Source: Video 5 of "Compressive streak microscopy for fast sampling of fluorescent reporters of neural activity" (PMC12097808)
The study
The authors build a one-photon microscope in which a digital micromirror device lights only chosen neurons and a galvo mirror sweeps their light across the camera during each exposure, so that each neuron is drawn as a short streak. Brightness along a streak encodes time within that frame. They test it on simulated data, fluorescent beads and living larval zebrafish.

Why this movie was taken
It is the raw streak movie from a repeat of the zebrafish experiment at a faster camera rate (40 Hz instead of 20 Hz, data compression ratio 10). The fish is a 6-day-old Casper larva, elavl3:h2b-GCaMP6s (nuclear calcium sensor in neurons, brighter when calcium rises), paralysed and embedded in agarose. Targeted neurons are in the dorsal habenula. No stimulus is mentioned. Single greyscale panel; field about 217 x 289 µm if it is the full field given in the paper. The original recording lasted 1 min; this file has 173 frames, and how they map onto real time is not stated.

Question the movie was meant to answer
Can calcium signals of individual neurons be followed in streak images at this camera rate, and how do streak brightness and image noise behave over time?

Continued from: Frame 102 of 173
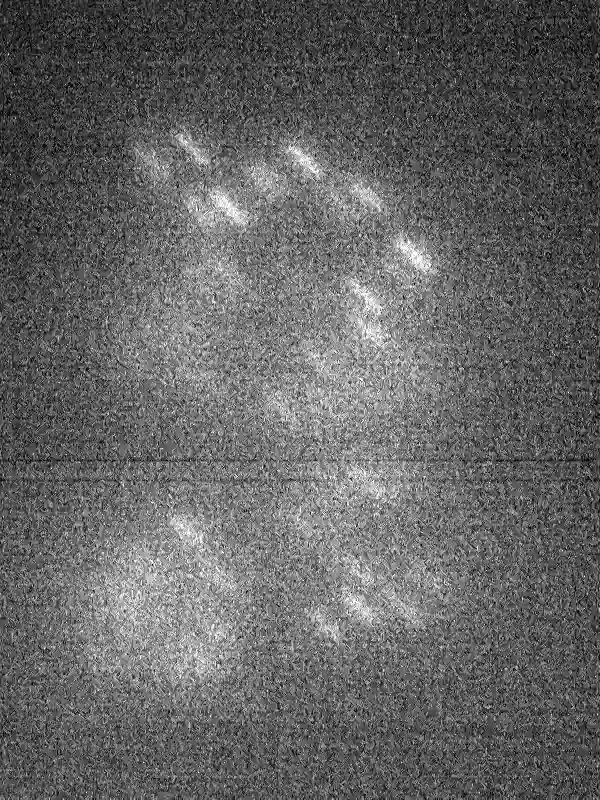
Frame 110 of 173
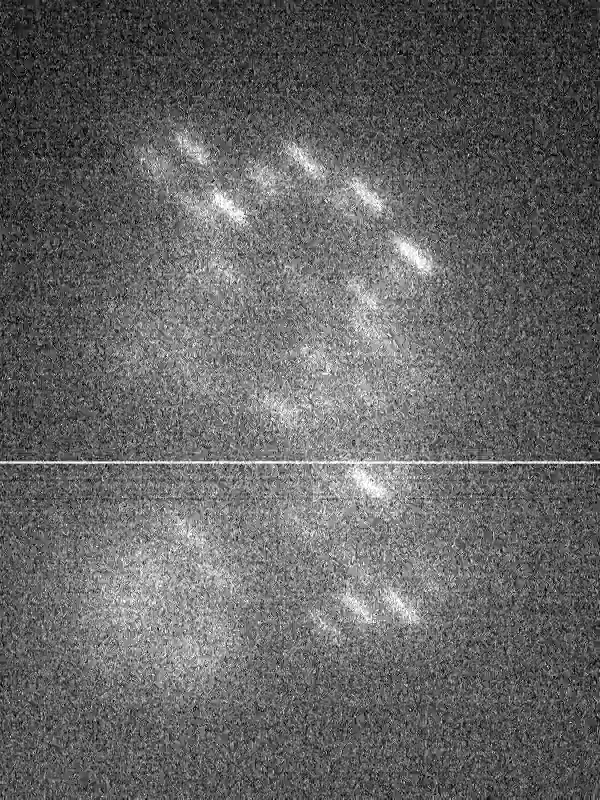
Several separated habenular neurons load calcium almost together. The neuron between the groups, faded to a diffuse patch at frame 102, starts to recover by frame 106 and is brightly lit from frame 107 through 110. This probably marks a new burst after a lull. At frames 107 to 108 the small cluster's middle cell and the one farthest from the hazy group also brighten, the latter leading by frame 110. In the arc, the strongest outer neuron returns to its peak and the neuron next to it strengthens and holds. This recurrence of near-coincident onsets makes shared input more plausible than frame 92 alone did, but chance remains possible.

Other neurons move the opposite way, so a uniform focus or lighting change is unlikely. The cluster cell nearest the hazy group is clear through frame 106, then fades as its neighbours rise. The arc's touching inner pair and the hazy group's leading cell also weaken, consistent with slowed firing and calcium clearance. The arc's far-end neurons stay brightly lit, so their recruitment around frame 102 was lasting.

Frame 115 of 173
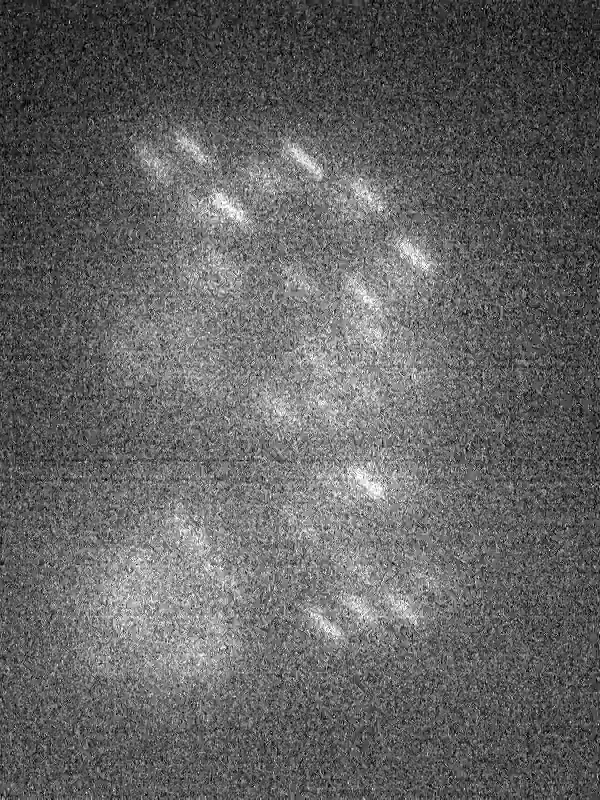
Activity in the small cluster passes back to the neuron nearest the hazy group. This cell, faint through frame 112, loads calcium at frame 113 and leads the cluster by frame 115. The middle cell dims from frame 113, and the farthest one, the leader since frame 107, follows by frame 115, as expected if their firing has slowed and calcium is clearing. The nearest cell also moved opposite to its neighbours around frame 107. Mutual inhibition or separate inputs could explain this, but so few reversals could also be chance.

In the large arc, the member of the touching inner pair farther from the small cluster brightens over frames 114 to 115, consistent with renewed firing, while the outer-edge neuron nearest it loses some signal. The neuron between the groups stays lit, slightly weaker by frame 115, so the calcium event that began around frame 106 is sustained. These opposite changes among close neighbours argue against a shared lighting or focus change.

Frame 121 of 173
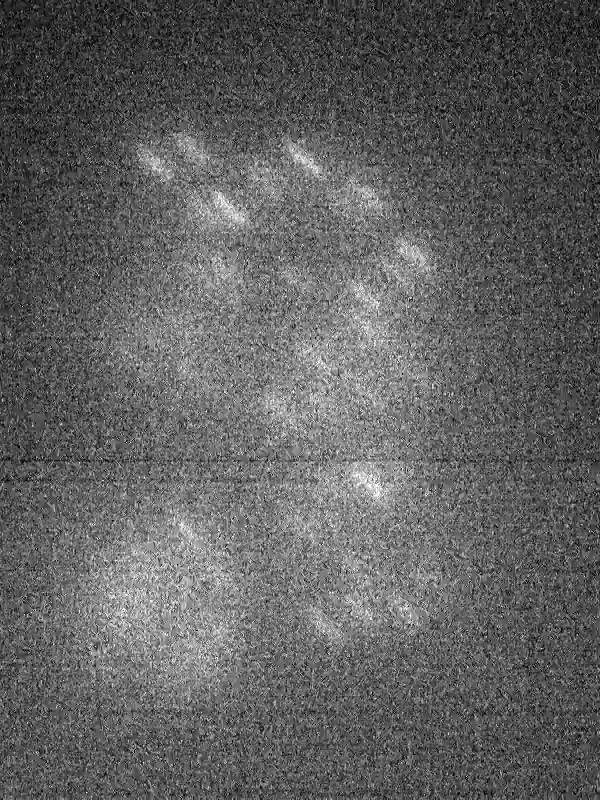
Most of the active habenular neurons are losing nuclear calcium signal, while one appears to be gaining it. In the small cluster, the cell nearest the hazy group loses the lead it held at frame 115. The three cells are similar by about frames 117 to 118, and all are weak by frame 121. Slowed firing followed by calcium clearance would explain this shared decline, which weakens the idea of mutual inhibition, since the others do not recover as the leader falls. The arc's touching inner pair and its brightest outer-edge neurons also dim, and the neuron between the groups weakens but stays lit.

At the arc end farthest from the small cluster, two adjacent outer neurons swap rank. One sharpens from a diffuse patch by frames 119 to 120, consistent with a new burst, while its neighbour fades by frame 121. Their divergence argues against purely uniform bleaching or focus loss, but a slight shared loss could contribute to the widespread dimming.

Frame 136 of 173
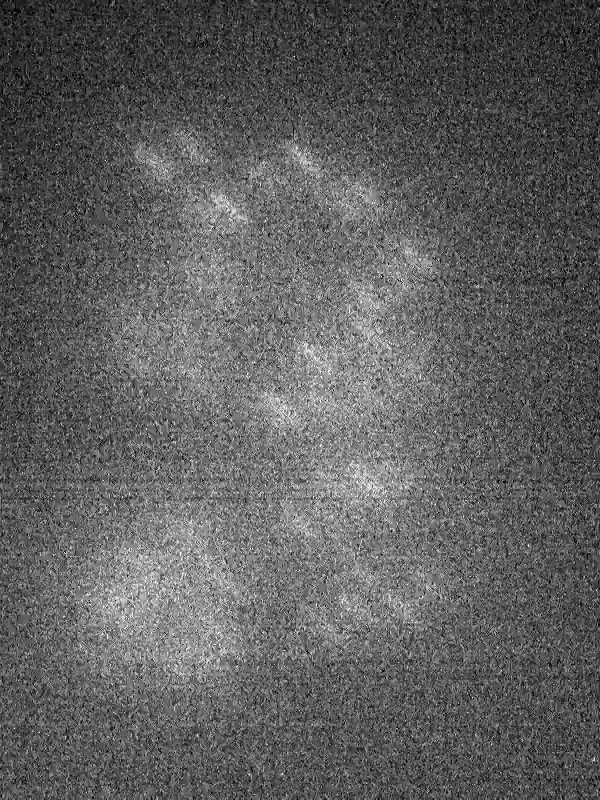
Activity in the large arc moves from its outer edge to its inner side while most other habenular neurons lose signal. One outer-edge neuron brightens over frames 121 to 125 and a second gains less, then both fade, one into haze by frame 133, as expected when a burst ends and nuclear calcium clears. At frame 123 many streaks, including the touching inner pair and the small cluster, look slightly clearer together; a small gain shared so widely for so short a time is more likely optical than neural. Meanwhile, the inner-side neuron nearest the cell between the groups rises modestly out of the haze by frame 129, is strongest around frame 131 and stays lit. A neighbour farther up the arc looks sharper at frame 136, still unconfirmed.

The two outer cells at the arc's far end and the neuron between the groups decline gradually, the latter to a blurred patch, and the small cluster sinks toward haze. The hazy group's leading cell is also lost, although the surrounding glow persists. That persistence makes lower illumination unlikely, but slight defocus could blur streaks alongside slowed firing. The inner neuron's rise shows that at least some changes are cell-specific.

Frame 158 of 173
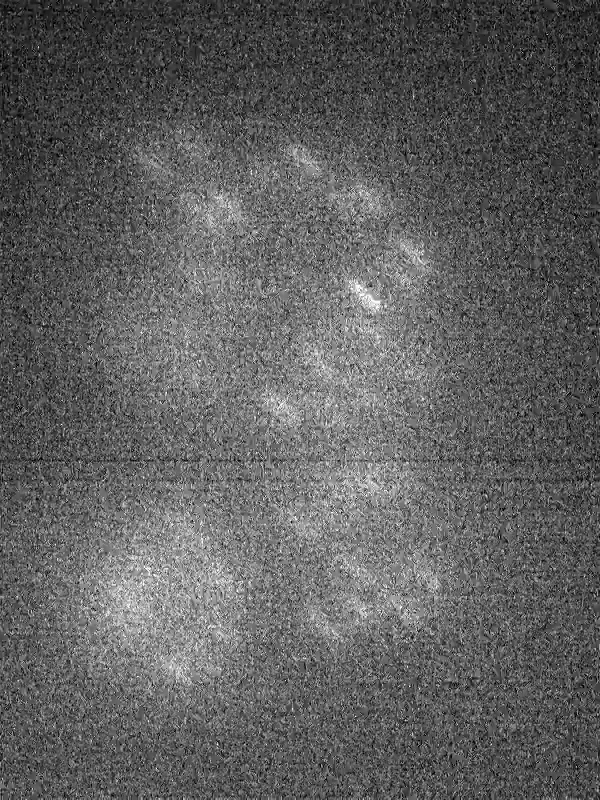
Two neighbouring neurons of the large arc load calcium in turn. An outer-edge cell brightens by frame 147, then slowly weakens. The inner-side cell beside it, only modestly visible at frame 140, jumps at frames 150 to 151 to the strongest signal in the field and is still there at frame 158, consistent with sustained firing. Staggered shared input or excitation between them could produce this order, but so could chance.

The hazy group is active again. An inner-edge neuron is distinct over frames 145 to 154, then fades, while a lower-edge one emerges by frame 151 and persists. In the small cluster, the cell nearest the hazy group brightens over frames 139 to 143 and fades again, and more streaks appear at frame 158, still unconfirmed.

The inner neuron that looked sharper at frame 136 is real but remains faint, changing no more than the noise. Its neighbour nearest the cell between the groups fades, then recovers by frame 158, whereas the cell between the groups sinks into haze. The sharp new streaks argue against lasting defocus as the cause of the earlier dimming.

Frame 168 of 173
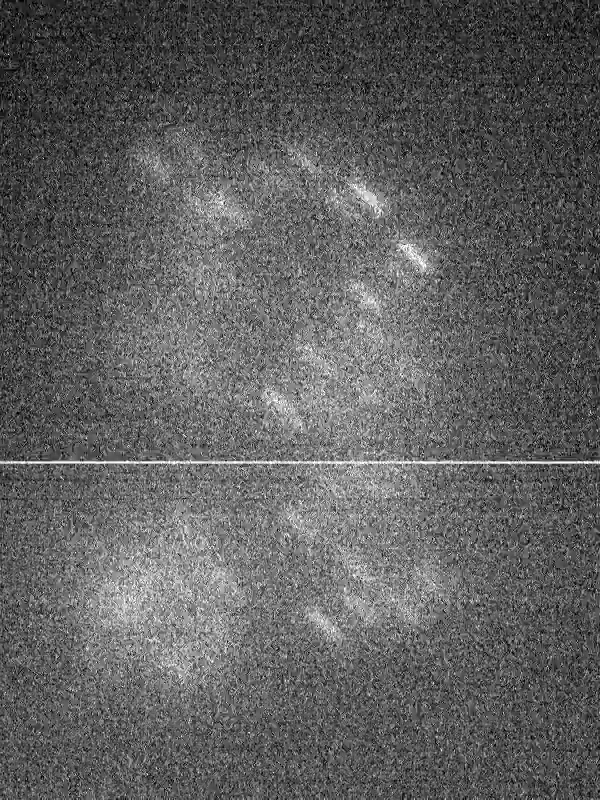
Two outer-edge neurons of the large arc load calcium almost together, while the inner-side cell that led at frame 158 winds down. The outer pair stays blurred through frame 166, then both are sharp and brightest in the field at frame 168, consistent with new bursts. One is the cell that brightened by frame 147 and then faded, so it has probably fired again. These two neighbours also rose together around frames 96 and 107, which modestly favours an input they share, although chance remains possible. The small cluster's neuron nearest the hazy group starts slightly earlier, clear by frame 166 and strong by frames 167 to 168.

The inner-side cell declines gradually from frame 161, as expected when firing slows and nuclear calcium clears. Its fall as the outer pair rises argues against a uniform gain in focus. The recovered neuron nearest the cell between the groups strengthens by frame 160 and persists, suggesting continued firing, whereas the hazy group's lower-edge cell, weaker than at its peak near frame 154, is now hard to separate from the glow.

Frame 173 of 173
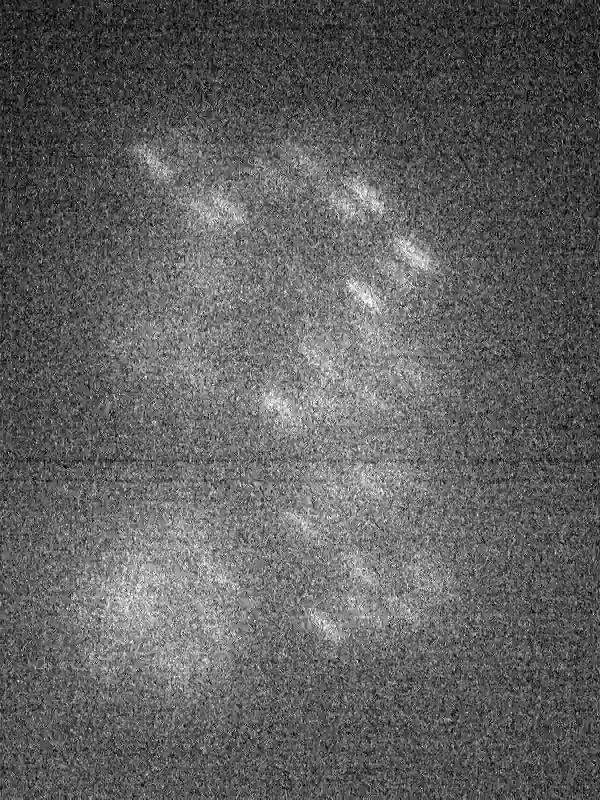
An inner-side neuron of the large arc, apparently the one that led at frame 158 and then wound down, gains nuclear calcium again. It stays moderate through frame 171, then sharpens at frame 172 and nearly matches the outer-edge neuron beside it by frame 173. This suggests renewed firing before its earlier calcium had fully cleared, so its decline was a lull.

That outer-edge neighbour stays bright after its frame 168 onset, through continued firing or slow clearance. Its partner farther along the edge loses some signal, as expected if its burst was shorter, so any shared input did not keep the pair in step. At the arc's far end, a neuron also becomes clearer by frames 172 to 173, though modestly. The small cluster's leading cell weakens slightly, and the hazy group remains unresolved.

New rises this late show that sensor and neurons still respond, so any bleaching has not abolished the signals. Strong events can be followed in single cells; weak ones remain close to the noise.

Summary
Dorsal habenular neurons relay forebrain and sensory signals to the midbrain, and many also fire without a stimulus. Firing lets calcium into the cell; when it reaches the nucleus, histone-tethered GCaMP6s brightens, slowly reporting summed bursts. Here activity moves among neurons while their positions stay fixed. By frame 34 several arc neurons and the hazy group's leading cell carry far stronger calcium signals than in frame 1. The neuron between the groups, moderately lit at first, is silent by about frame 32, switches on abruptly at frame 43, stays lit beyond frame 79, fades by frame 102 and fires again, probably, from about frame 106. The small cluster's lead changes repeatedly. An outer-arc cell peaks near frame 97, and three cells at the arc's far end are recruited by frame 102. Many cells dim by frame 121, yet new events appear at frames 147, 151, 168 and 172. By frame 173 the early brightest arc neuron is weak and other arc cells lead. Spontaneous firing, unobserved input or the excitation light itself could drive this turnover; blue light activates the left dorsal habenula in other larvae (PMC5670518). Signals lose half their height in about 7 to 15 frames. At 25 ms per frame that is under 0.4 s, faster than the roughly 2 s of a related nuclear sensor (PMC4244806), so the file very probably skips frames. If it evenly covers the whole minute, each step is about 0.35 s.

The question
Partly. Strong calcium signals can be followed in individual neurons: the neuron between the groups rises at frame 43, is bright at frames 79 and 115, and is nearly lost at frame 173. Neighbours often change oppositely, as at frames 29 to 34 and 113 to 115, so much of the brightness change is cell-specific. Weak cells remain close to the noise, and the hazy group's glow hides many of its neurons. Grain stays constant to within a few per cent, and one sensor row flashes as a readout line in 12 frames, including 13, 48 and 79. The groups' diffuse glow ends within about 3% of its starting level, so strong bleaching shared by the whole field is unlikely. The early brightest neuron nevertheless falls to about a third of its starting signal, and its own bleaching cannot be separated from falling calcium. Calcium change within streaks and true 40 Hz tracking need the raw data.

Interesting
1. Neurons brighten almost together at frames 92, 107 and 168, with partly overlapping membership, and two outer-arc neighbours rise together three times. Across all cells, onsets cluster in time more than in time-shifted traces, but this disappears when only well-separated cells are compared, and frame 92 may include a slight shared sharpening. Input shared by neighbours is therefore plausible; a habenula-wide ensemble is not shown. Confidence is low to moderate. Longer recordings, followed by silencing candidate inputs, would test it.

2. The neuron between the groups stays lit for dozens of frames, then recovers after fading. This could mean prolonged firing, perhaps intrinsic to the cell, or repeated input. The long signal is clear and outlasts the usual fall of other cells several-fold, so slow clearance alone is unlikely; its cause remains uncertain. Simultaneous electrical recording, with and without synaptic blockers, would separate these.

3. The small cluster's cell nearest the hazy group moves opposite to its neighbours around frames 107 and 113, but over the whole movie the three cells rise and fall together more often than apart, and they dim together by frame 121. Partly shared input with separate timing fits better than standing mutual inhibition. Confidence is low, especially with overlapping glow. Stimulating one cell while recording the others, with and without inhibition blocked, would test for a connection.

